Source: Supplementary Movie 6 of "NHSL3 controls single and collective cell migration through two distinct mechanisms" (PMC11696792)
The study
The authors use MCF10A cells, an untransformed human breast epithelial line, to test what NHSL3, a member of the Nance-Horan syndrome protein family, does in cell migration. The gene encodes three long isoforms (i1, i2, i3L) and one short isoform (i3S).

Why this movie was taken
To compare isoforms one at a time in single migrating cells. Six panels; top row: parental cells (Par), NHSL3 knock-out (KO), KO stably expressing i1; bottom row: KO expressing i2, i3L or i3S. The re-expressed isoforms carry a Flag-GFP tag, but no fluorescence is shown: the images are greyscale transmitted light. Cells are sparse, on fibronectin-coated dishes, filmed with a 10x objective. Blue and green lines are the tracked paths of individual cells, two per panel in the last frame. One frame every 10 min; the printed clock (h:min) runs from 00:00 to 08:10. Scale bar 40 µm.

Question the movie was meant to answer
How do the paths of single cells, in particular how well they keep a direction (migration persistence), compare between parental cells, KO cells and KO cells expressing each isoform?

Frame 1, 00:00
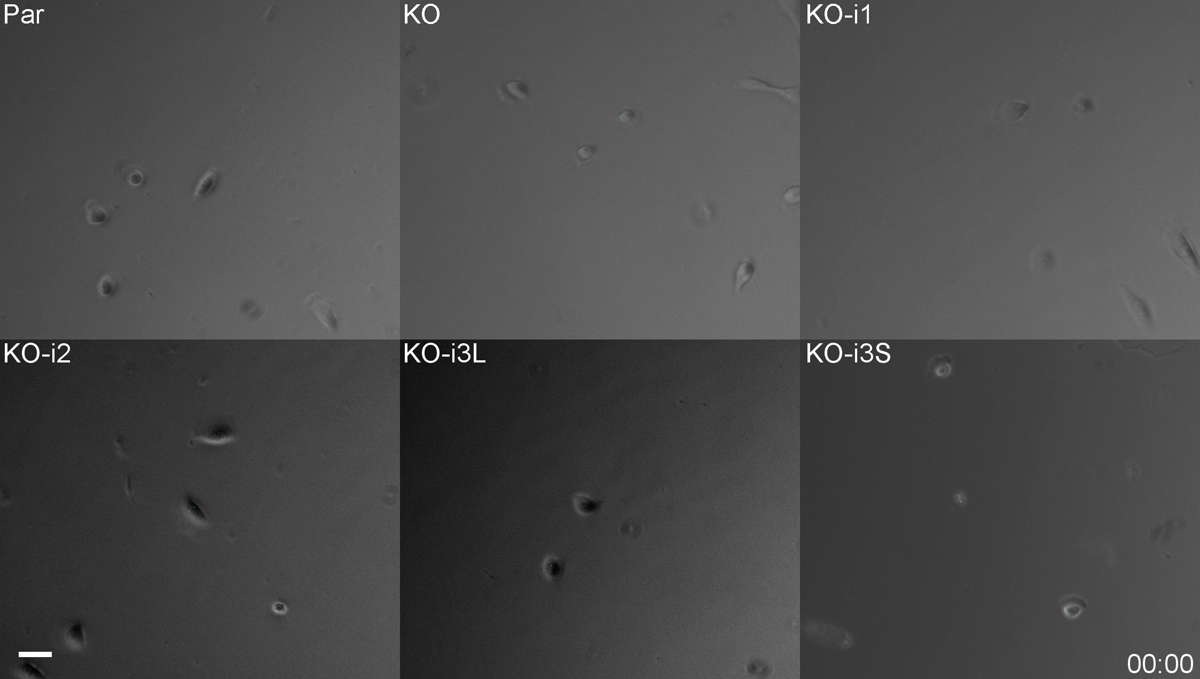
These MCF10A breast epithelial cells are sparse enough to migrate singly, without neighbours to steer them through cell-cell contacts. On fibronectin, each cell grips the dish through integrins and advances by pushing out a lamellipodium, a thin sheet driven by branched actin. In migrating cells generally, Rac1 activates the WAVE complex, which switches on Arp2/3 to build that network, and feedback from the network helps keep Rac active at the same edge. A stable front gives a straight path; competing or collapsing fronts make the cell turn. Other Nance-Horan family proteins bind WAVE components, so NHSL3 probably acts on this machinery. The experiment asks whether losing it changes how well cells hold direction, and which isoform, restored alone, reverses any change.

At the start, the cells are already in different states in every genotype. Some are spindle-shaped, as in the parental and i1 fields; others are compact and rounded, perhaps weakly spread or near division. Two i3S cells carry a faint, thin skirt on one side of a thick body, which suggests a lamellipodium and a front-rear axis. With few cells and no paths yet, these shapes reveal neither persistence nor any isoform effect.

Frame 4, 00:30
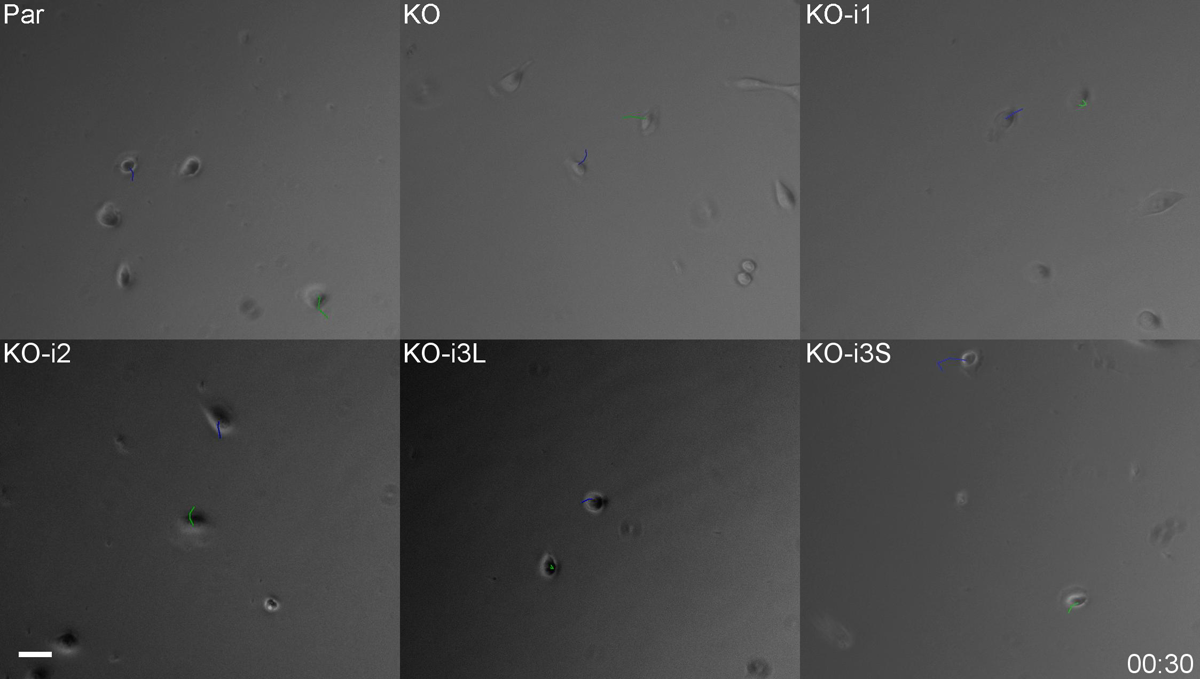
Within half an hour the cells are already crawling and changing their front-rear axes. The upper i3S cell shows this best: its thin skirt, probably the lamellipodium, sweeps round the cell, from the upper-left side at the start to the upper right by 00:10 and the right and lower right by 00:20-00:30. The thick body follows, covering roughly 35 µm. Its path bends because the front rotates step by step, probably as Rac1-WAVE-Arp2/3 activity fades at one end of the edge and rises at the other.

Shape and speed also vary within genotypes. The spindle-shaped parental cell becomes compact, while one tracked i1 cell elongates as it moves and the other makes a tiny loop. One i3L cell barely moves; its neighbour advances a little.

In the KO field, an untracked elongated cell rounds up by 00:20 and is two round daughters by 00:30, so this cell could divide without NHSL3.

Both tracked KO cells move, so migration does not require NHSL3. Three steps per path are too few to compare persistence.

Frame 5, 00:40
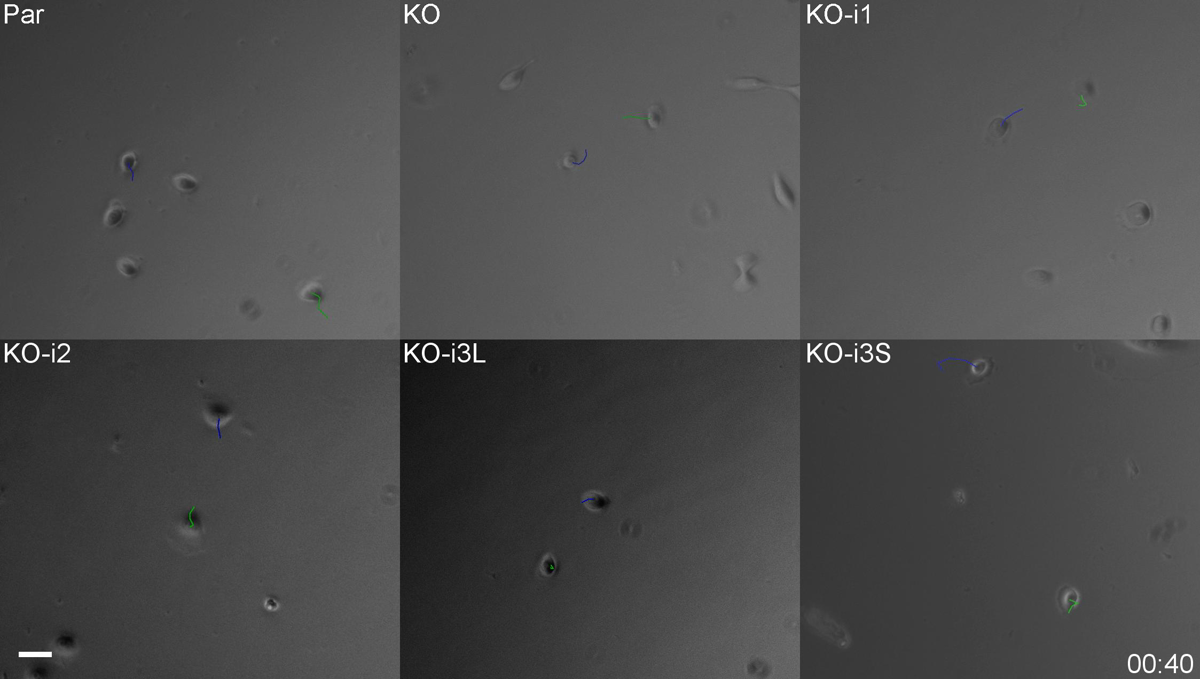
The two tracked i3S cells link front position to path. The upper cell keeps its thin skirt on the leading side, and its body advances again, bending slightly toward it. In the lower cell, the skirt already lay on the upper-left flank at 00:30; now the body has shifted that way, putting a sharp kink in its path. A new front thus seems to precede the turn, as expected if branched actin pulls the body after it, although the actin itself is not visible.

The KO daughters have gone from two round cells to a flattened hourglass, still joined or touching in the middle. They are probably rebuilding integrin adhesions and spreading after mitosis, so NHSL3 is not needed to begin re-spreading.

Elsewhere, one KO cell follows a smooth hook, the lower-right parental cell continues fairly straight, one i1 cell stays on course while the other jitters, and the i3L cells barely move. Four steps cannot separate genotype from cell-to-cell variation.

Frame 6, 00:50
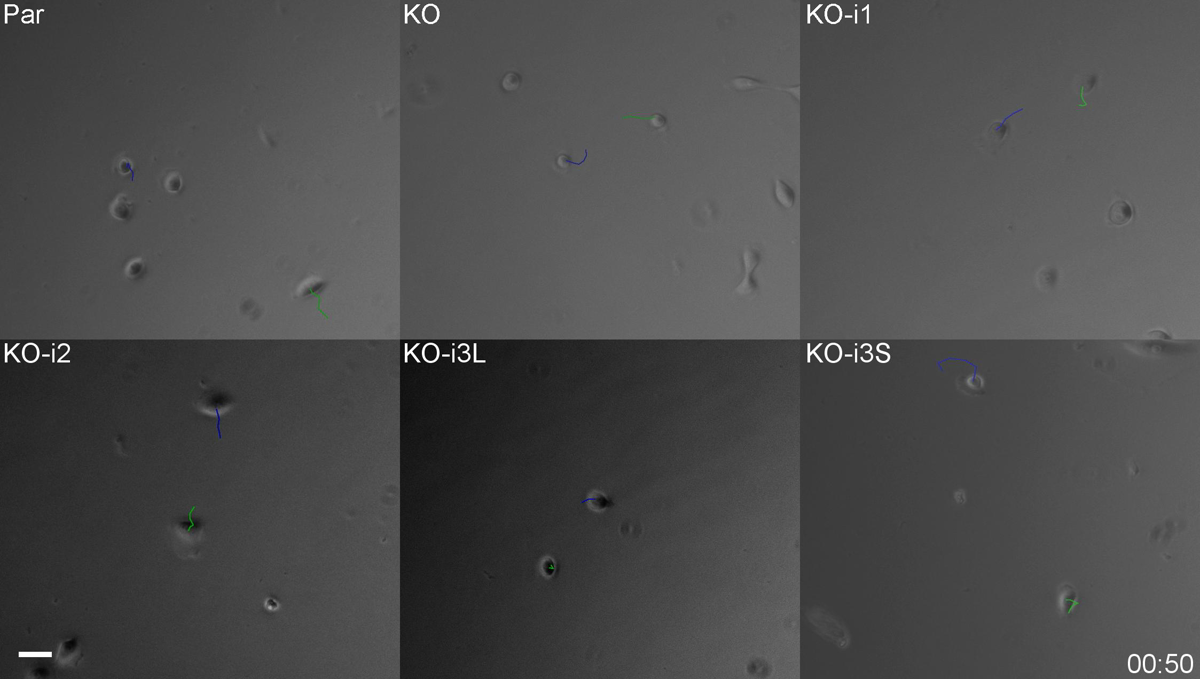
Several cells now hold a front-rear axis while others lose theirs, within the same genotype. The lower i2 cell crawls toward the thin sheet spread ahead of its body. That sheet has narrowed from a broad fan and its rim has an irregular fold, probably a lamellipodium partly withdrawing or ruffling, yet the cell keeps its general heading despite small zigzags. The upper i2 cell advances the opposite way, nearly straight, and widens across its path. Both i2 cells are shaded alike while moving oppositely, so the bright side alone does not mark the front.

The lower-right parental cell also widens across its direction of travel, as expected if protrusion spreads along a broad front. Its path is more kinked than "fairly straight" implied. The other tracked parental cell doubles back, and the upper i3S cell curls farther round its arc.

The KO daughters move apart but keep a thin connection, probably a midbody bridge stretched by their spreading. Persistence still cannot be ranked.

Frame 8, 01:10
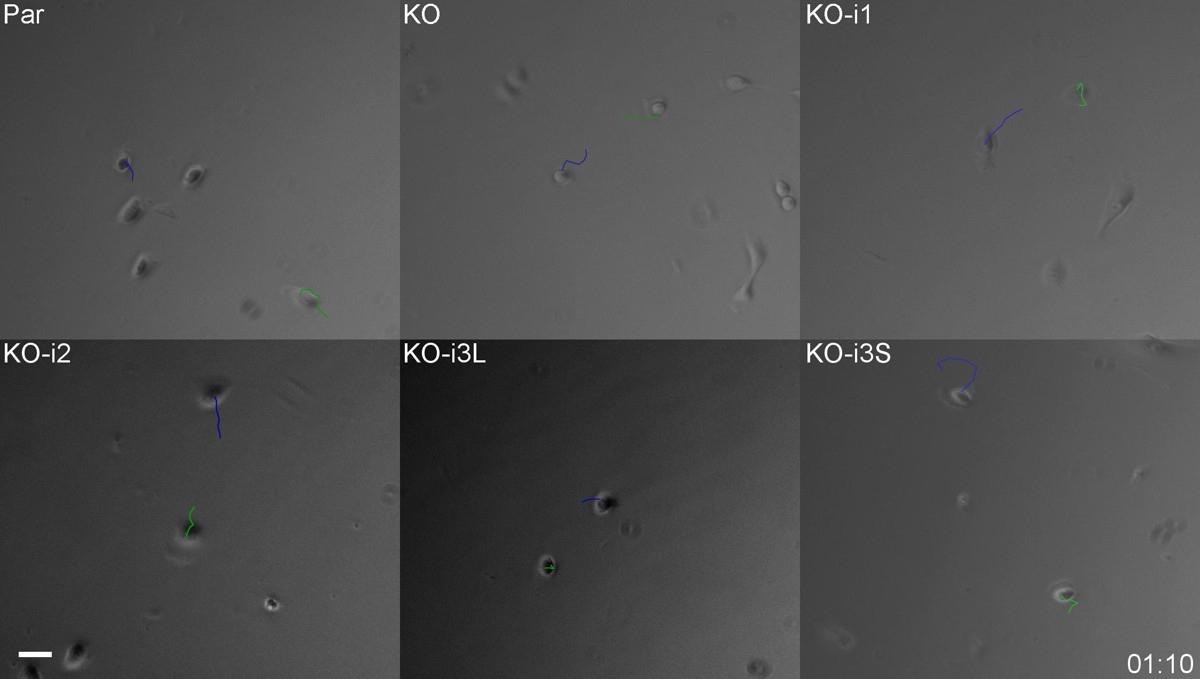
The second tracked i3S cell now turns by moving its front. At 00:50 its body was elongated across its leftward path; by 01:00 a faint skirt capped its upper end, and by 01:10 the body has swung its long axis round to lie behind that skirt, with the path bending the same way. Protrusion was probably suppressed along the old flank while branched actin built up at the new one. The upper i3S cell instead keeps its skirt ahead on the inside of its arc, so a maintained but slowly rotating front can also produce a curve.

The lower i2 cell's sheet re-broadens by 01:00, then narrows to folded arcs as the body slows, consistent with a lamellipodium that repeatedly spreads and withdraws. An untracked i1 cell goes from disc to spindle.

Two more untracked KO cells divide: one near the field edge rounds up by 01:00 and is two daughters by 01:10, and another at the upper left, already round at 00:50, is also a touching pair by 01:10. The earlier pair stretches farther apart, still linked. Tracked KO and parental cells both turn, so genotype differences remain unresolved.

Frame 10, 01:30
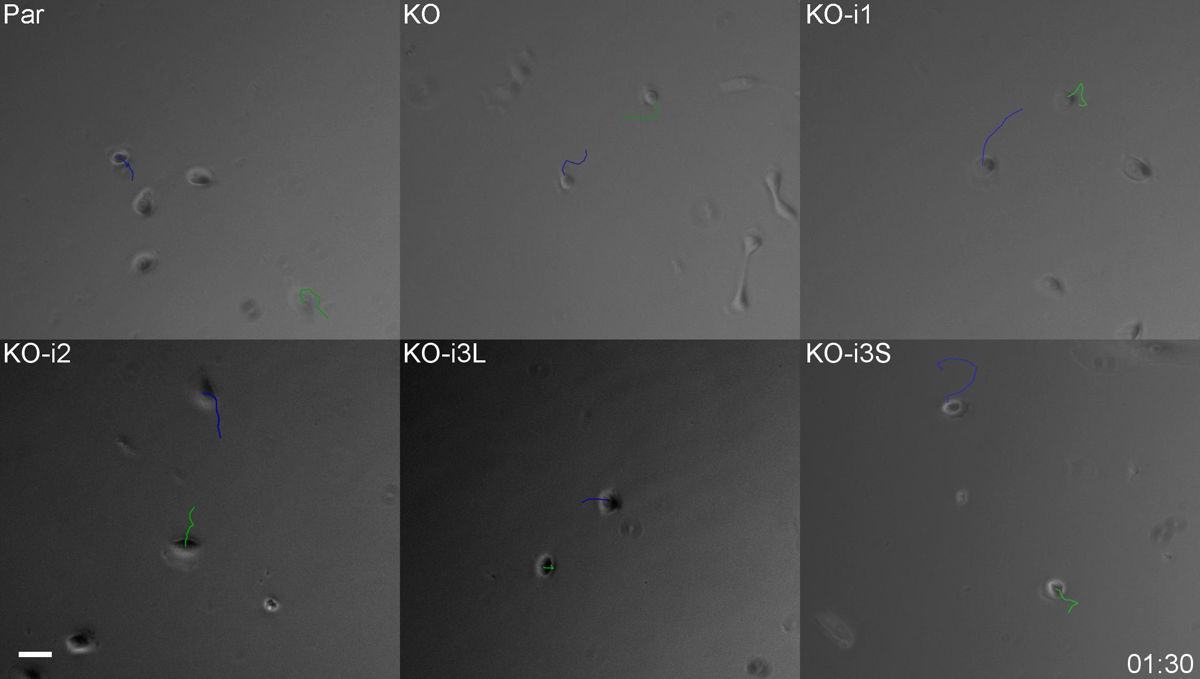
The upper i2 cell now loses a heading it had held for over an hour. At 01:10 it was broad across its nearly straight path; by 01:20 the path has turned almost at a right angle, and by 01:30 the old leading end has narrowed to a taper while the body shifts sideways. Protrusion probably collapsed at the old front and a flank took over. The lower i2 cell does the opposite: its body widens behind a re-broadened sheet and keeps its heading, so the earlier folding was not loss of the front. One isoform thus shows both outcomes.

The upper i3S cell becomes compact and its skirt switches from the lower-left side at 01:20 to the lower right at 01:30, so a new front has opened across its course. The lower-right parental cell hooks back and one i1 cell follows a smooth curve.

The second KO pair goes from round daughters to a stretched dumbbell within 20 minutes, repeating the first pair's re-spreading. The first pair remains linked an hour after dividing. The i3L cells barely move.

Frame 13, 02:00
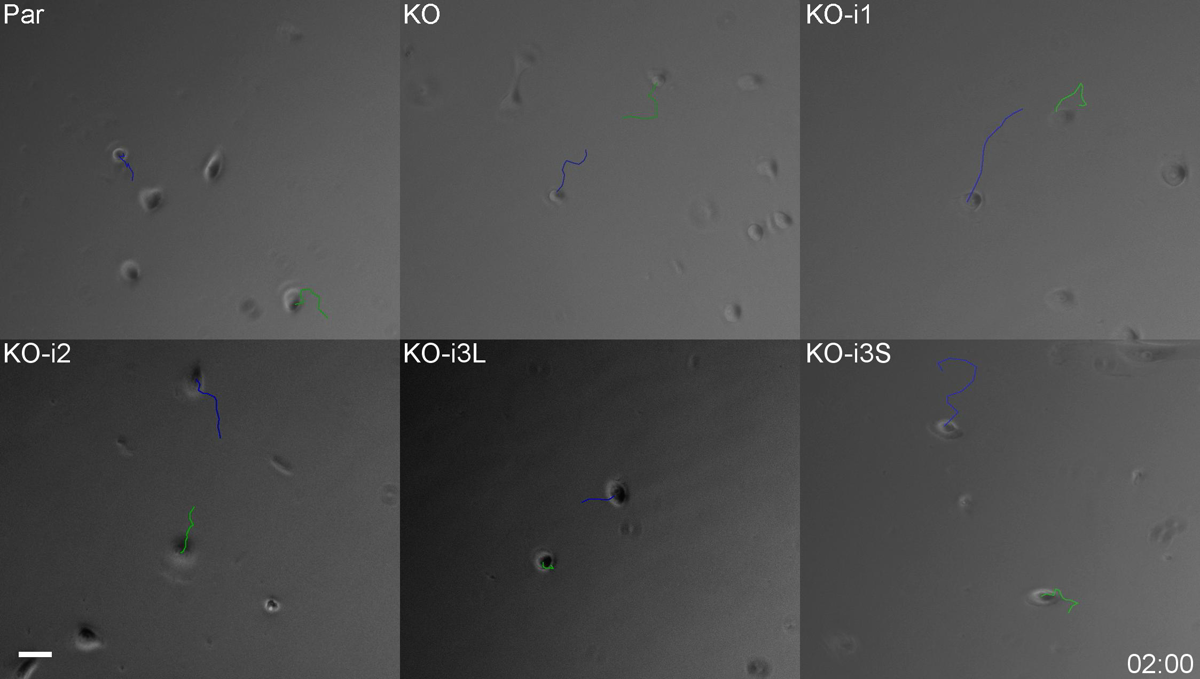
Two KO sibling pairs now lose their visible bridges, so daughters can apparently separate without NHSL3. The longer dumbbell is two cells by 01:40, and the pair at the field edge follows by 02:00, while a third pair at the upper left, divided by 01:10, is still a stretched dumbbell. The longer pair's tapered inner ends shorten as the daughters become compact, probably because tension is released. A bridge too thin for this optics could persist.

The upper i3S cell first steps to the lower right, toward the flank where its skirt lay at 01:30. The skirt meanwhile extends to the lower left by 01:40, and by 01:50 the body has swung that way. Here, too, protrusion precedes the turn, by about 10 minutes. The other i3S cell bends from an upper-left to a leftward course and elongates behind a left-side skirt.

The upper i2 cell resumes roughly its original heading, so the loss noted at 01:30 was a sidestep. The lower i2 cell's sheet thins into faint folds and its body slows. One i1 cell still advances smoothly, but its partner and the KO cells turn, so persistence remains unranked.

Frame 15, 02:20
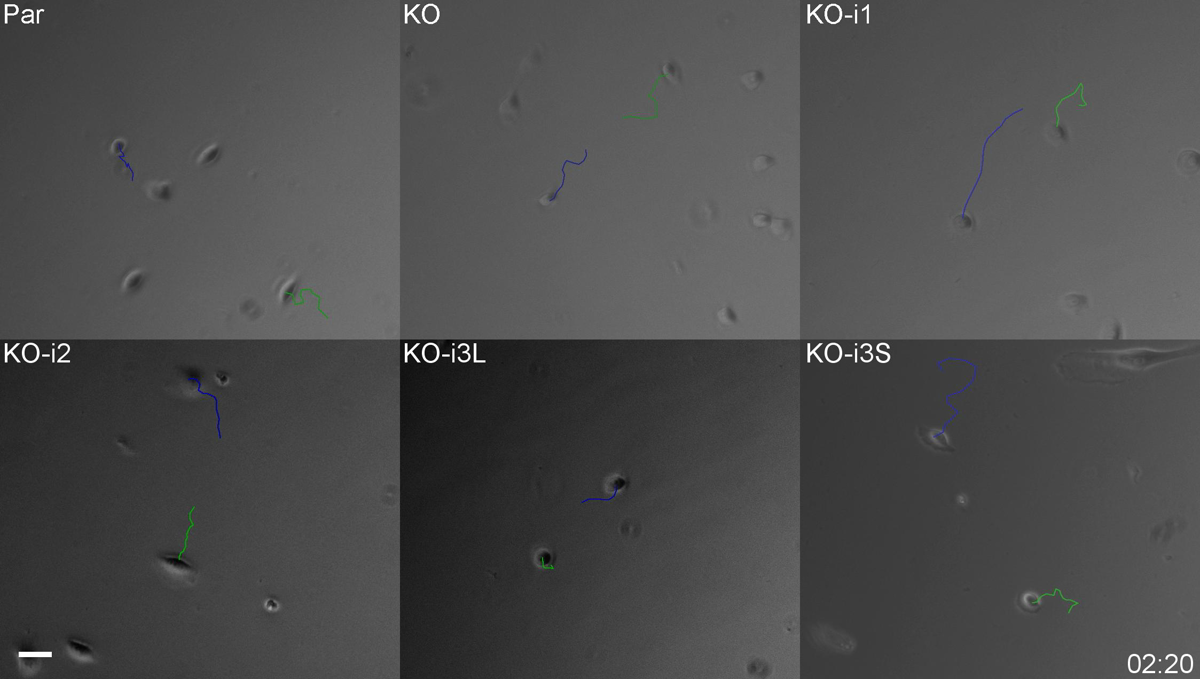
The i3S cells now strengthen the link between front position and path. The upper cell's body rotates to lie broadside behind its lower-left skirt, and the path then runs that way, so the front rebuilt by 01:40 has lasted and now steers it. Its partner keeps a left-side skirt as its elongated body becomes compact while advancing, probably by rear retraction catching up. An untracked i3S cell entering at the top edge spreads a broad, scallop-edged sheet.

The lower-right parental cell makes a small kink, then advances up-left, its body stretched across the new course behind a faint sheet. The lower i2 cell again broadens across its path and keeps its heading, whereas the upper one stalls. One i1 cell still travels almost straight.

In the KO field, two cells join at 02:10 and abut now, but they are not sisters: one daughter of the first pair has crawled up to the lower daughter of the edge pair, whose own sister stays apart. Contact between migrating cells can therefore look like a division bridge. Persistence still cannot be ranked.

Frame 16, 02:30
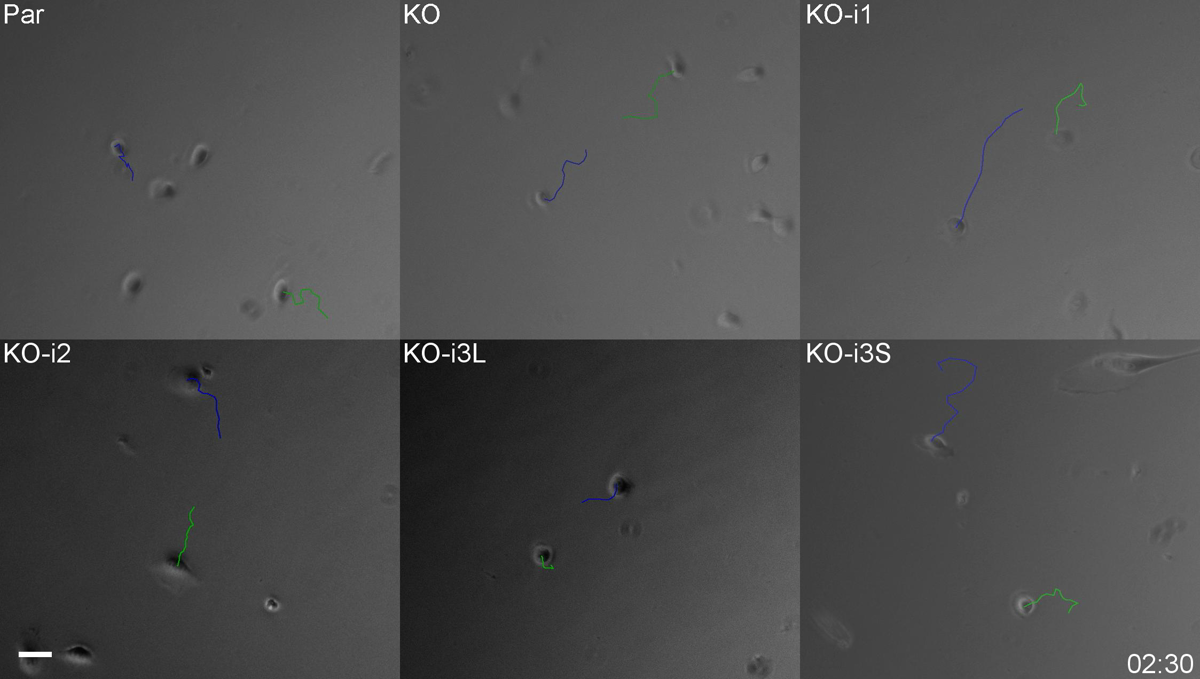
The large i3S cell at the top edge is the clearest example of coordinated advance. Its scalloped sheet has become a smoother, deeper fan whose lower rim has moved outward, while the cell body shifts toward the fan and the rear stays drawn out as a long taper. Branched actin is probably filling in the rim while adhesions at the back have yet to release. The far left tip has hardly advanced, so protrusion is strongest along the lower flank.

The upper i3S cell keeps its lower-left skirt but takes only a short step, so a lasting front does not guarantee speed. Its partner goes on leftward, bending slightly downward, while staying compact. The lower i2 cell likewise re-forms a broad fan but hardly advances.

One i1 cell, straight until now, slows and bends its course slightly, and the lower-right parental cell narrows as its sheet fades. The i3L cells barely move, so persistence cannot yet be ranked.

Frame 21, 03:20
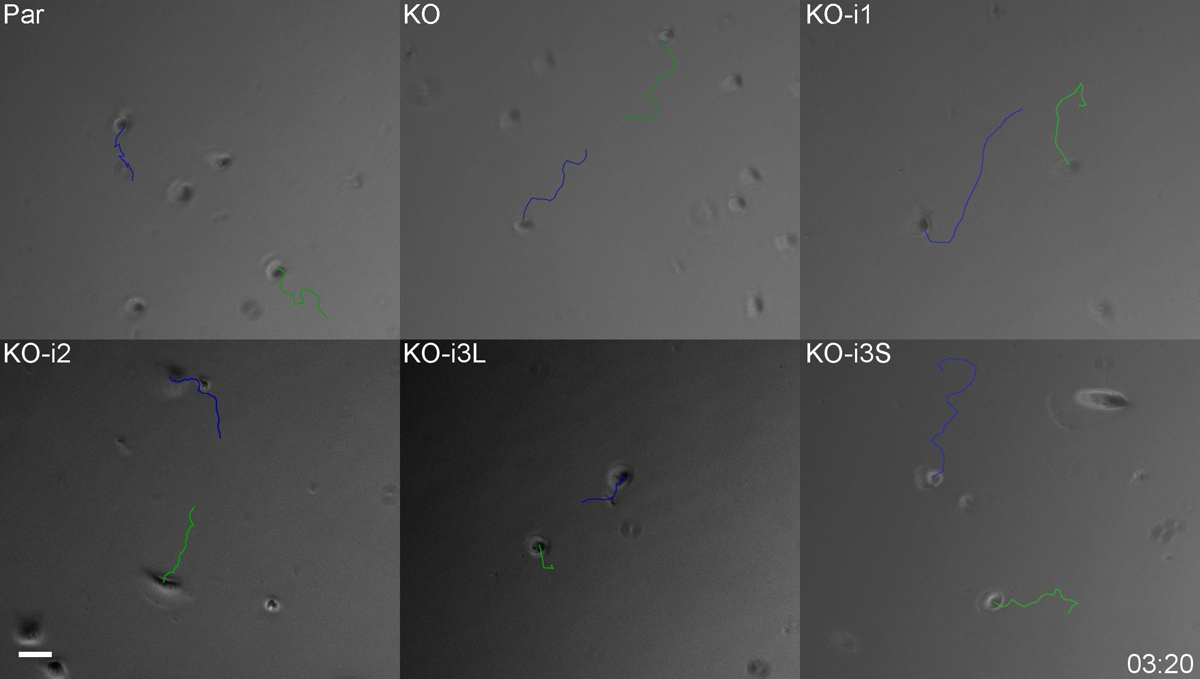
The large untracked i3S cell now releases its long rear. Through 03:00 it keeps a long taper behind its fan while the body shifts toward the fan; by 03:10 only a short hooked stub remains, and by 03:20 the body is a spindle about 70 µm long with a short pointed rear. Tension from the advancing front and myosin contraction probably built up until the rear adhesions gave way, so protrusion is steady but retraction abrupt. The fan persists ahead, so recoil did not erase polarity.

The straightest i1 cell abruptly hooks left and then back upward. A faint sheet on its left flank at 02:50 preceded this, again suggesting that a new front outcompeted the old one. The lower i3S cell holds its leftward course.

The two KO cells from different pairs stretch a thin connection between them at 02:40-03:00 and part by 03:10, just as two separate parental cells join end to end at 02:50 and part by 03:10. Unrelated neighbours evidently adhere and then pull apart. The upper-left KO sisters lose their bridge around 02:50-03:00, about 100 minutes after dividing. Genotypes still overlap.

